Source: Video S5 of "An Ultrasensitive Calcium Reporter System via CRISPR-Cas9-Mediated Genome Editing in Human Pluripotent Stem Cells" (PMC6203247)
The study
The authors use CRISPR-Cas9 to insert the calcium sensor GCaMP6s at the AAVS1 locus of H9 human embryonic stem cells, differentiate these into cardiomyocytes with the GiWi protocol, and test whether the reporter can be used to characterise cardiomyocyte function.

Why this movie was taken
It belongs to a set of bright-field and fluorescence videos of knockin cardiomyocytes without drug, or with 1 or 10 µM isoprenaline, a non-selective β-adrenoreceptor agonist. This one is the bright-field video at 10 µM. It is a single greyscale panel with black side borders; no fluorescence is shown, so calcium is not reported here and only cell outlines and movement can be seen. The printed clock runs from 00:00:00:00 to 00:00:07:11, read as seconds and frames at 25 frames per second, about 7.4 s in all. No scale bar is shown.

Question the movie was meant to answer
Do the cardiomyocytes move during isoprenaline treatment, and if so, how often, how much, and where in the field?

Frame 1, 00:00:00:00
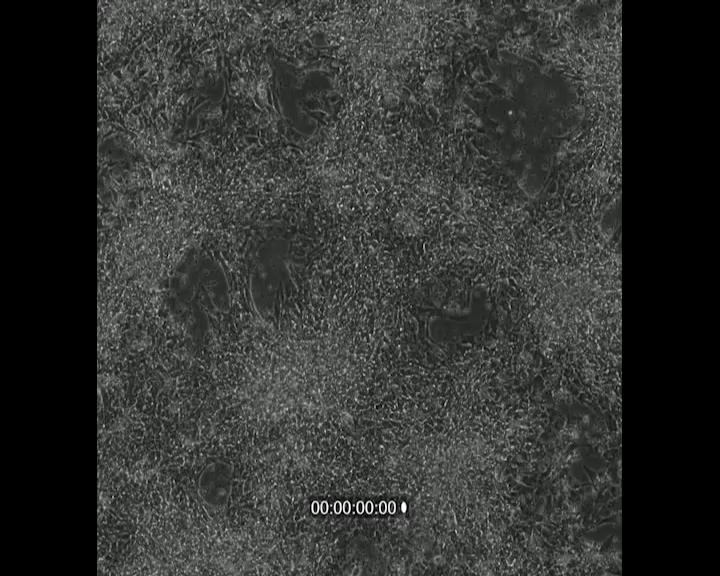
Human embryonic stem cell-derived cardiomyocytes have grown here into a nearly continuous, crowded sheet, packed so densely that their refractile, granular texture hides most individual borders. The sheet is interrupted by smooth patches with rounded or lobed edges, some rimmed by elongated cells or strands lying along the margin. The largest patch holds several pale, rounded bodies spaced like nuclei, and part of its rim looks like a cell edge, so it is probably covered by very thin, spread cells rather than empty. Bright-field cannot tell cardiomyocytes from non-muscle cells that came through differentiation.

In such cultures, cells typically depolarise spontaneously, pass current through gap junctions, admit calcium through L-type channels and release more from the sarcoplasmic reticulum. Calcium binding to troponin lets myosin pull on actin, and re-uptake by SERCA allows relaxation. Isoprenaline acts on β-receptors to raise cAMP and activate PKA; in responsive cardiomyocytes this speeds pacemaking, calcium cycling and relaxation, and often strengthens contraction. The movie tests the mechanical end of this chain at 10 µM, since GCaMP6s is not being read.

The sheet is intact and attached, but one still cannot place it in contraction or rest. The granules and patch margins serve as natural landmarks: if the muscle shortens, they should shift and return. Without a drug-free comparison here, any rate cannot by itself be credited to isoprenaline.

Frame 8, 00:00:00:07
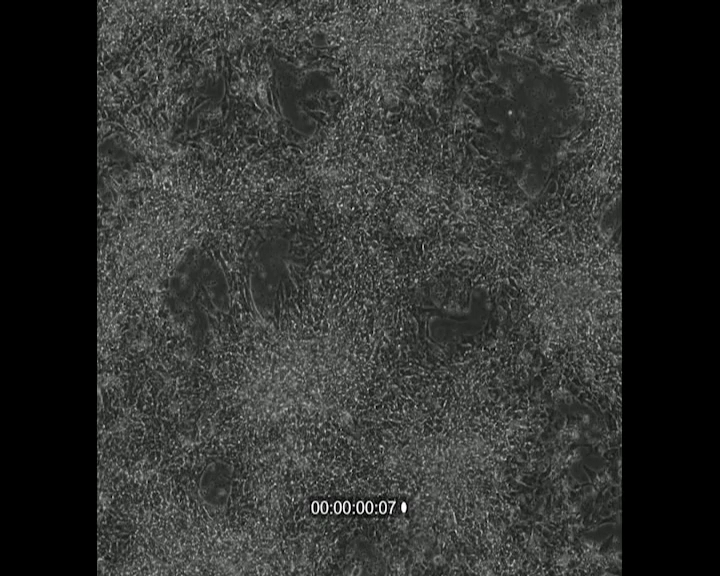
The cardiomyocyte sheet contracts for the first time. It lies still until clock 00:03. By 00:04 a few parts of the layer have begun to shift, between the small round patch near the clock and the region below the L-shaped patch, and by 00:07 the crowded layer has moved almost everywhere. The cells are therefore being activated nearly together, within about 0.1 s, as expected when gap junctions carry an action potential through a coupled sheet and calcium then reaches the myofilaments.

The shortening is small and uneven. The layer above the two strand-bordered patches and the layer between the L-shaped patch and the clock draw together, while the tissue around them is stretched. The largest shifts, near the outer edge of the largest patch, are only about 0.4% of the field's width, and the notch of the L-shaped patch hardly moves. Such local give and take suits an attached sheet, in which stronger cells pull on weaker neighbours. One beat gives no rate, and nothing in it yet reports on isoprenaline.

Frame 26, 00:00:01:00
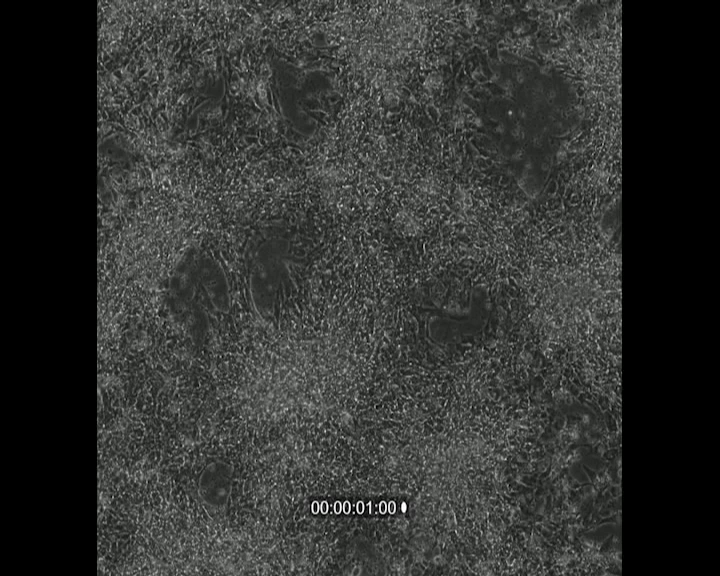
The cardiomyocyte sheet holds its first contraction and then relaxes. The dense layer stays shortened until about 00:16, lets go abruptly at 00:17 and is back at its resting positions by about 00:24, so most of the shortening lasts around 0.4 s. Relaxation needs calcium to leave troponin, mainly by SERCA re-uptake into the sarcoplasmic reticulum. In responsive cells PKA speeds this by releasing SERCA from phospholamban, although this single twitch cannot show that the drug did so.

The sheet does not simply retrace its path. While it relaxes, roughly a third of the regions that had moved pass their resting position and shift the other way before settling, notably in the dense layer between the upper patches. Those cells are probably letting go sooner and being pulled by neighbours that still hold tension. In other stem cell-derived sheets, rigid surfaces produce similarly uneven, multiphasic contractions [PMC9299844]; the surface under these cells is not stated.

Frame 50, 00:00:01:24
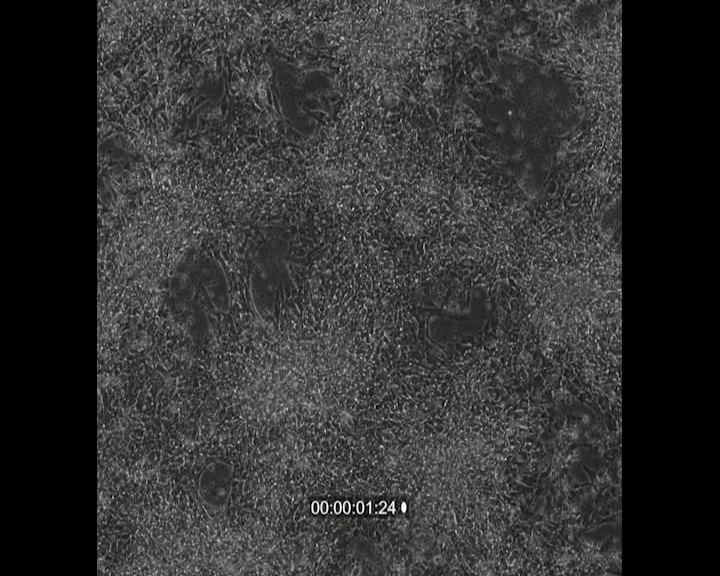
The cardiomyocyte sheet rests between beats for the whole of this second. Every part of the dense layer, the strands beside the smooth patches and the granule in the largest patch stay at their relaxed positions, with only faint texture changes from compression.

This is mechanical diastole: cytosolic calcium is presumably low and few myosin heads are attached, although calcium is not measured here. In spontaneously beating stem cell-derived cardiomyocytes, the interval is usually set by slow depolarisation of the pacing cells, driven by HCN current, sodium-calcium exchange after local calcium release, and calcium channels. cAMP acts on all of these, directly at HCN and through PKA at the others, so an effective dose of isoprenaline should shorten this pause. Its length cannot be given until a second beat ends it. The stillness also shows that the earlier movement was not a slow drift of the dish: the sheet came back and stayed.

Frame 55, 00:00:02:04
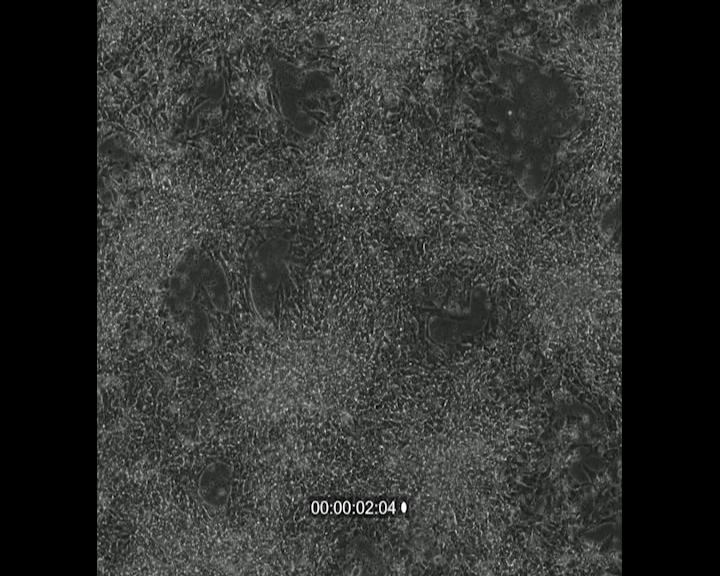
The cardiomyocyte sheet is still at rest over nearly all of this 0.2 s, so the pause since the first beat continues. The L-shaped patch, the curved strands and almost all of the dense layer keep their relaxed positions.

Only in the layer beside the small round patch near the clock is there a slight shift at the very end. The same place was among the first to move in the opening beat, so this may be the start of the next contraction, arriving where tension develops first or where neighbours resist least. It is a small sign in a compressed recording that refreshes its picture only every two or three frames, so it is suggestive rather than secure. If a pacing site lies on that side, its current would pass through gap junctions to the rest of the sheet within a fraction of a second, and movement elsewhere should follow at once.

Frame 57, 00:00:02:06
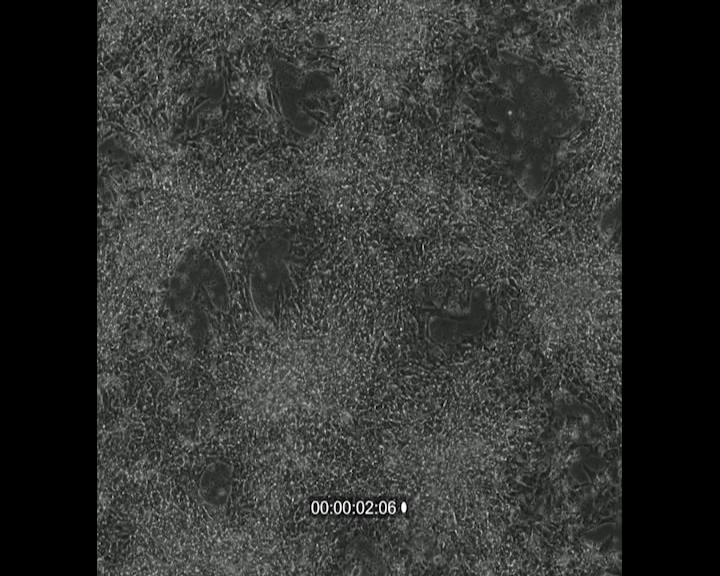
The cardiomyocyte sheet contracts again. Within these 0.08 s the dense layer goes from rest to about nine-tenths of its full displacement, over most of the field at once. The same regions move in the same directions as before: the layer above the strand-bordered patches and the layer between the L-shaped patch and the clock draw together, while the L-shaped patch's notch stays nearly fixed.

So close a repeat argues for a regular trigger acting on a stable mechanical layout, where the same strong cells pull on the same weak ones in each beat. About 2.0 s separates this upstroke from the first, a rate near 30 per minute, although one interval does not establish a rhythm. The upstroke is too steep for the recording's effective sampling to resolve, so it gives only an upper limit on how fast excitation and shortening spread. A rate alone does not show that isoprenaline raised it.

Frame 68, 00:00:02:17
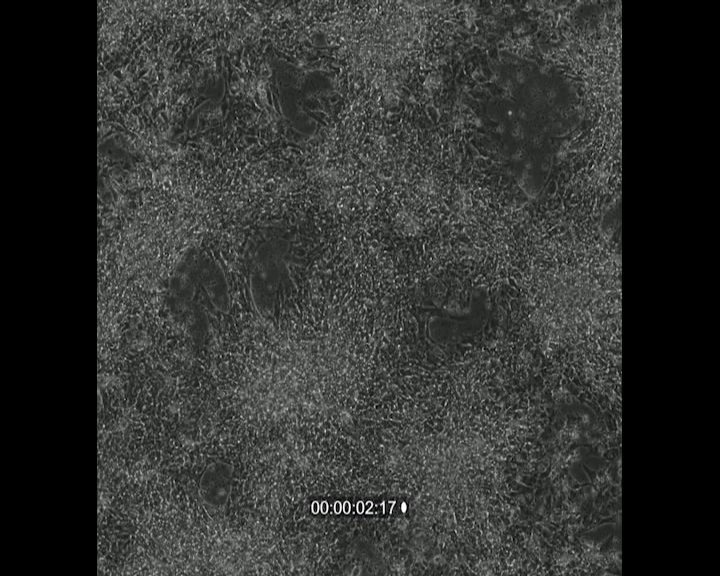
The cardiomyocyte sheet completes its second contraction, holds it and begins to relax. A few regions, including the dense layer below the strand-bordered patches, reach full displacement only at 02:08, when most of the sheet has already shortened. The shortening then changes little until 02:16, and at 02:17 the sheet has given back about half of it.

The late regions may receive excitation slightly later, or may be held back until neighbours have pulled them; movement alone cannot separate these. The plateau probably reflects myofilaments kept active while cytosolic calcium remains high. In human stem cell-derived cardiomyocytes the action potential and calcium transient are commonly long compared with the time taken to develop force, so a flat-topped twitch is not surprising. β-adrenergic stimulation would be expected to trim it by speeding calcium removal, but that needs a drug-free twitch from the same sheet for comparison.

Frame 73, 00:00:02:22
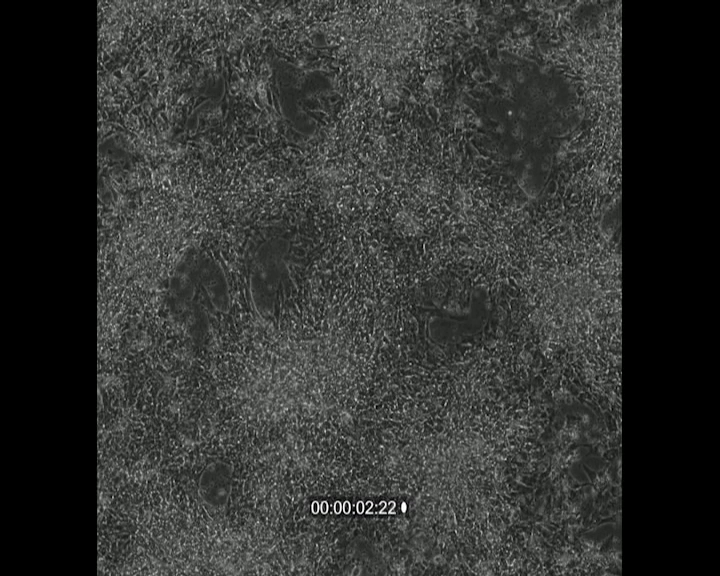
The cardiomyocyte sheet finishes relaxing from its second beat. By 02:19 the original pattern of shortening has gone, but the layer is not yet back in place: about a third of the regions that moved now lie on the other side of their resting positions, and they settle by 02:22. The dense layer between the upper patches and the layer below the L-shaped patch do this most clearly, much as they did after the first beat.

Relaxation is therefore active in a mechanical sense. Cells that release calcium from troponin early are probably stretched by neighbours still under tension, and recoil when those let go in turn. Differences in SERCA activity, action-potential length, sarcomere order or adhesion could all set this sequence. From half-shortened at the upstroke to half-relaxed takes about 0.5 s in this beat. The coarse sampling makes differences of 0.1 s between beats unreliable.

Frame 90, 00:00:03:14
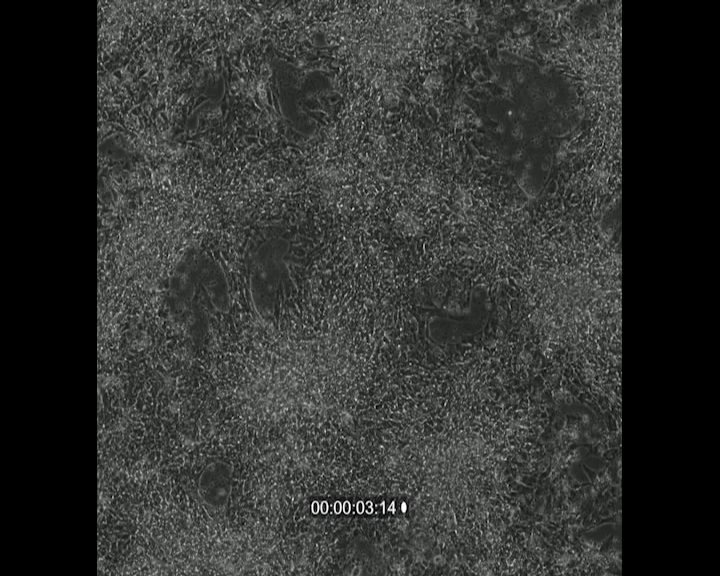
The cardiomyocyte sheet rests again throughout this 0.68 s. The dense layer, the L-shaped patch and the strands hold their relaxed positions, and no isolated patch twitches out of turn.

The stillness is informative because it falls between two whole-sheet beats. In poorly coupled or calcium-overloaded cultures, clusters may fire on their own, or a beat may be followed by an afterdepolarisation and an extra twitch, and strong β-adrenergic drive raises that risk by filling the sarcoplasmic reticulum. Neither is visible here. The simplest reading is that one rhythm governs the whole field, with enough gap-junction coupling for it to be followed everywhere, and that membrane and calcium handling recover cleanly after each beat. Small calcium waves without shortening could still pass unseen, because bright-field does not report calcium.

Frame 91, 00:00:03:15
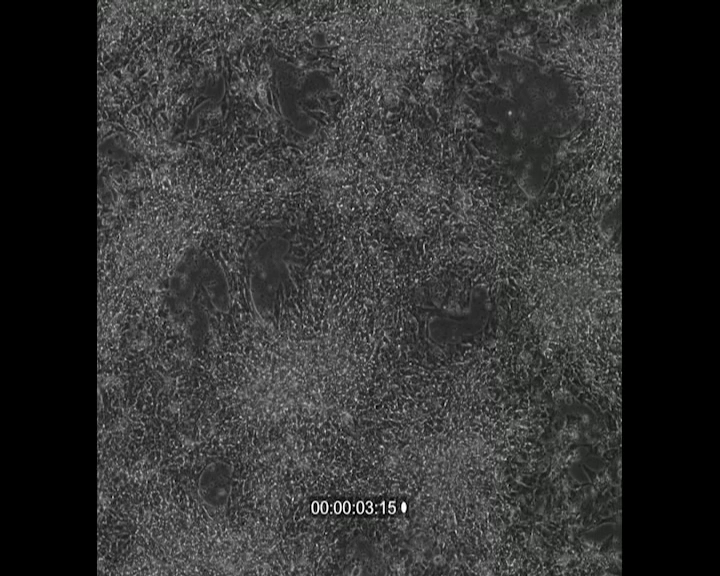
The cardiomyocyte sheet stays relaxed over this single 40 ms frame. The L-shaped patch, the cells projecting into it and the granules along its lower margin keep their shape and spacing. The crowded layer changes slightly in shade along a straight-edged block with no displacement of cells, which points to video encoding rather than to a contraction front.

The sheet is now well into diastole, more than 0.6 s after the second beat finished relaxing. During this time the pacing cells should be depolarising slowly toward threshold, while the sarcoplasmic reticulum, already reloaded, holds the calcium for the next release. None of this moves a landmark until troponin is bound again, so bright-field is blind to it. A single still frame adds nothing about rate or about isoprenaline.

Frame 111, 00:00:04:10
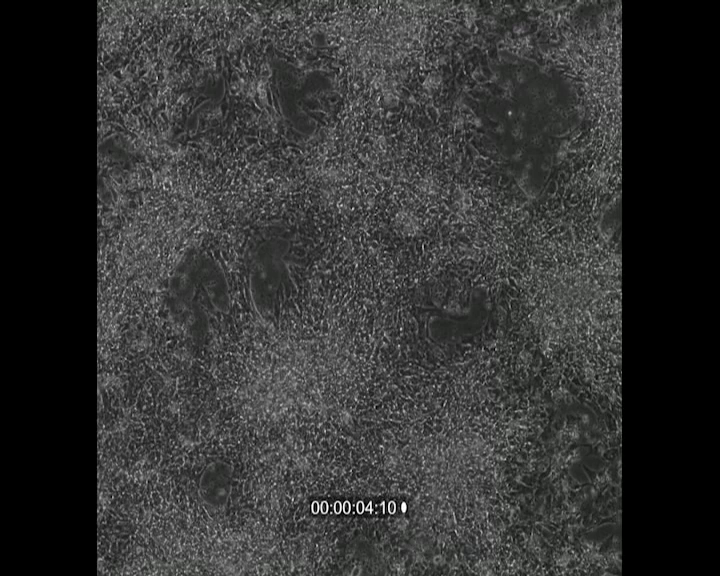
The cardiomyocyte sheet rests until about 04:07 and then contracts a third time. At 04:08 the beat is caught part-way: roughly a third of the regions that move have shifted by more than half, and by 04:10 the whole pattern is complete. The regions and directions match the first two beats closely.

This upstroke follows the second by about 2.1 s, against 2.0 s between the first two, so the sheet is beating regularly at close to 30 per minute. Regularity suggests one dominant pacing source, with the rest of the layer following through gap junctions. The part-way picture shows that shortening does not begin everywhere at once, although it may reflect slower force development in some cells as well as later arrival of the impulse. The return to rest before each beat also speaks against sustained contracture from calcium overload.

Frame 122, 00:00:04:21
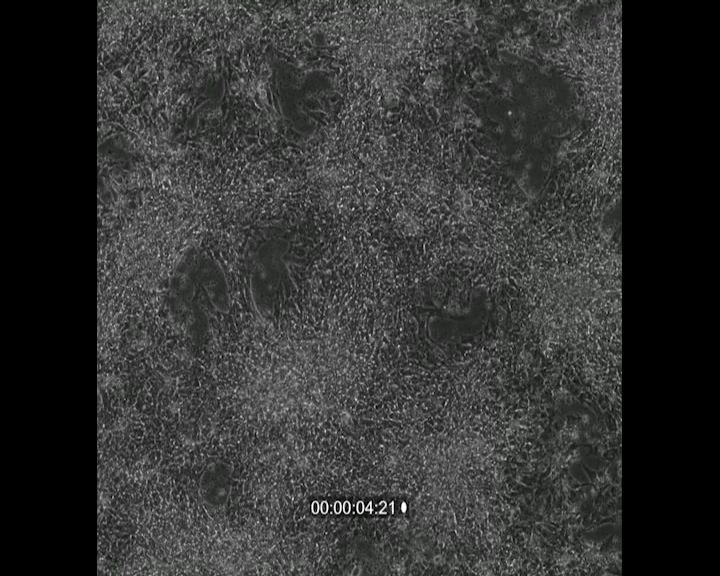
The cardiomyocyte sheet holds its third contraction until about 04:18 and is most of the way through relaxing by 04:21. Little of the shortening pattern remains by then, but the layer is still displaced: as in earlier beats, close to a third of the moved regions have swung past their resting positions.

That the backward swing returns in the same places makes random jitter or compression an unlikely cause. It is better read as a property of the tissue, in which cells with shorter activity are stretched at the end of each beat by cells that hold tension longer. In models of such sheets, uneven peak calcium between joined cells is enough for strong cells to shorten while weak ones lengthen [PMC9299844]. Here the calcium differences themselves are not measured. PKA could make them smaller or larger, depending on how evenly the cells respond to isoprenaline.

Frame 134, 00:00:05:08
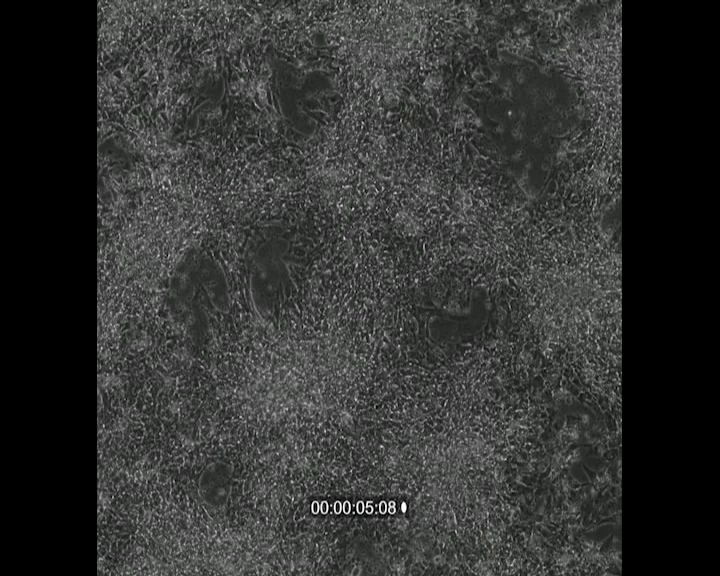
The cardiomyocyte sheet completes its third relaxation and enters diastole. The last displaced regions return by about 05:00, and from then to 05:08 the dense layer, the lobed patches toward the field's edge and the L-shaped patch all hold their resting positions. Cell outlines below the clock soften in place without moving, as compression would produce.

The landmarks come back to nearly the same places after each beat, to within a small fraction of the beat itself. The sheet is therefore behaving elastically: strained adhesions, matrix and passive filaments such as titin probably help to pull the cells back once the cross-bridges detach, and no lasting slip, tear or cell rounding accompanies the beating. At this rate the sheet appears able to shorten and recover fully, with no beat building on the one before, so there is no sign of incomplete relaxation at 10 µM isoprenaline.

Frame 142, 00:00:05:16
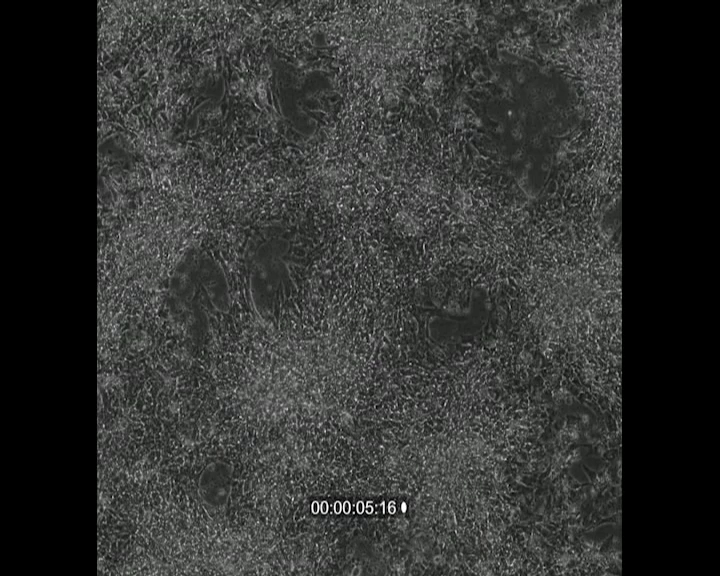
The cardiomyocyte sheet stays at rest over this 0.32 s, in the pause after its third beat. The L-shaped patch, the cells projecting into it and the bright cluster in the dense layer near the clock keep their relaxed positions; fine contrast changes in place, without direction.

The steady rhythm so far also bears on how lasting any drug response might be. In other cardiomyocytes, sustained agonist leads receptor kinases and β-arrestin to uncouple β-receptors from cAMP production, which would slow a stimulated rate back toward its basal value over minutes. Seconds of recording cannot show that, and the time since isoprenaline was added is not given. What can be said is that the intervals so far show no progressive slowing. Whether this rate lies above the sheet's own basal rate needs a drug-free recording.

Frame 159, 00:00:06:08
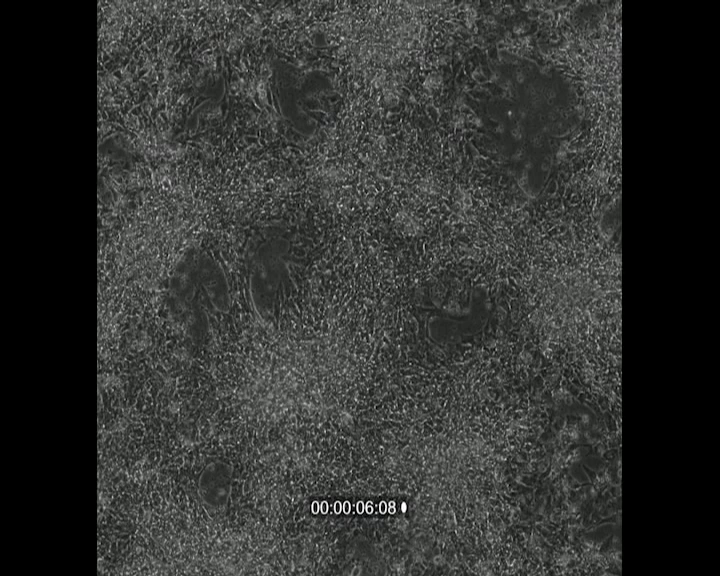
The cardiomyocyte sheet rests for almost all of this 0.68 s, and only at the end do small parts of it begin to move. From 06:07 the layer beside the small round patch near the clock shifts slightly, with a few other spots in the lower dense layer, while the rest of the field is still.

These places also moved early in previous beats, and so probably mark a fourth contraction beginning. The repeated early movement suggests that excitation reaches this side of the field first, or that these cells develop force faster or are less firmly held. A fixed pacing site at or beyond this edge would explain the consistency, but mechanics alone cannot locate it, since cells can be dragged before they contract themselves. During the pause, cAMP from β-receptor stimulation would be expected to steepen the pacing cells' depolarisation, partly by binding HCN channels directly; the movie does not show that step.

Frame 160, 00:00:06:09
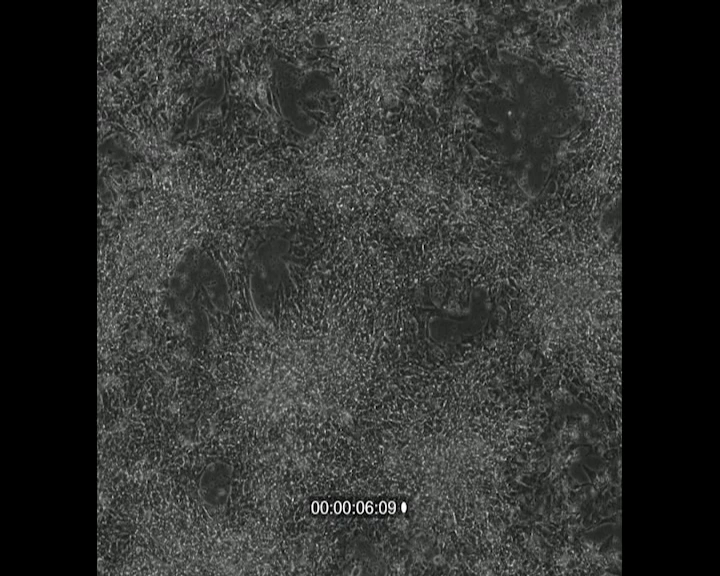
The cardiomyocyte sheet contracts a fourth time, and this single 40 ms step catches most of the upstroke. The small early shift beside the round patch near the clock has now become a whole-sheet movement, with the dense layer close to its full displacement. The L-shaped patch's notch and the granule in the largest patch remain almost still, as in earlier beats.

About 2.0 s has passed since the third upstroke. Three intervals of roughly 2.0, 2.1 and 2.0 s give an average near 30 beats per minute, with no visible irregularity beyond what the recording can time. Such steadiness fits an orderly pacing source rather than triggered extra beats from calcium overload. The contrast between the moving layer and its smooth patches also suggests that the patches contain little active muscle. The apparent speed of this step is partly set by how seldom the picture refreshes, so it does not measure contraction velocity.

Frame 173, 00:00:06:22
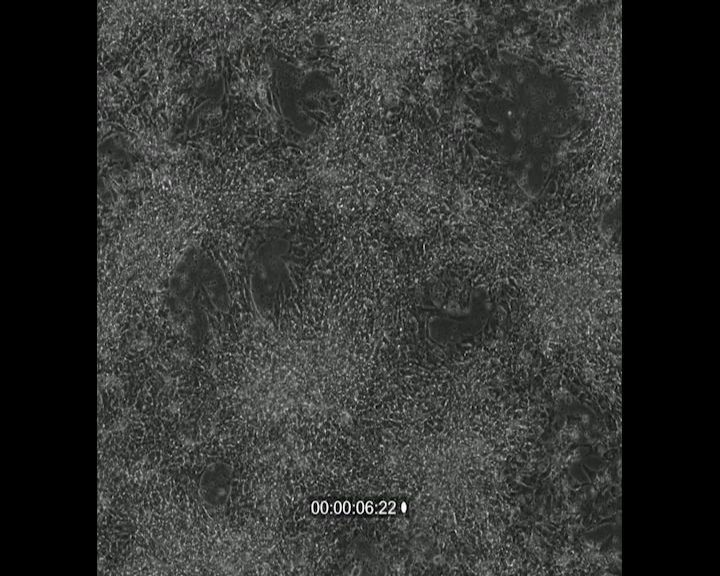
The cardiomyocyte sheet completes its fourth contraction, holds it and largely relaxes. The slower regions, including the dense layer below the strand-bordered patches, catch up by 06:11; shortening then declines only a little until 06:19, eases at 06:20 and has mostly gone by 06:22.

The order within the beat again repeats: movement beside the small round patch, then most of the sheet, then the slower regions. The beat is also about as large as the earlier ones, so calcium release and force are probably stable from beat to beat, with no alternation between strong and weak beats. Alternation would be expected if calcium re-uptake could not keep pace with the rate. That the sheet shortens fully and relaxes within about half a second leaves roughly three-quarters of each cycle for filling the sarcoplasmic reticulum and recovering excitability.

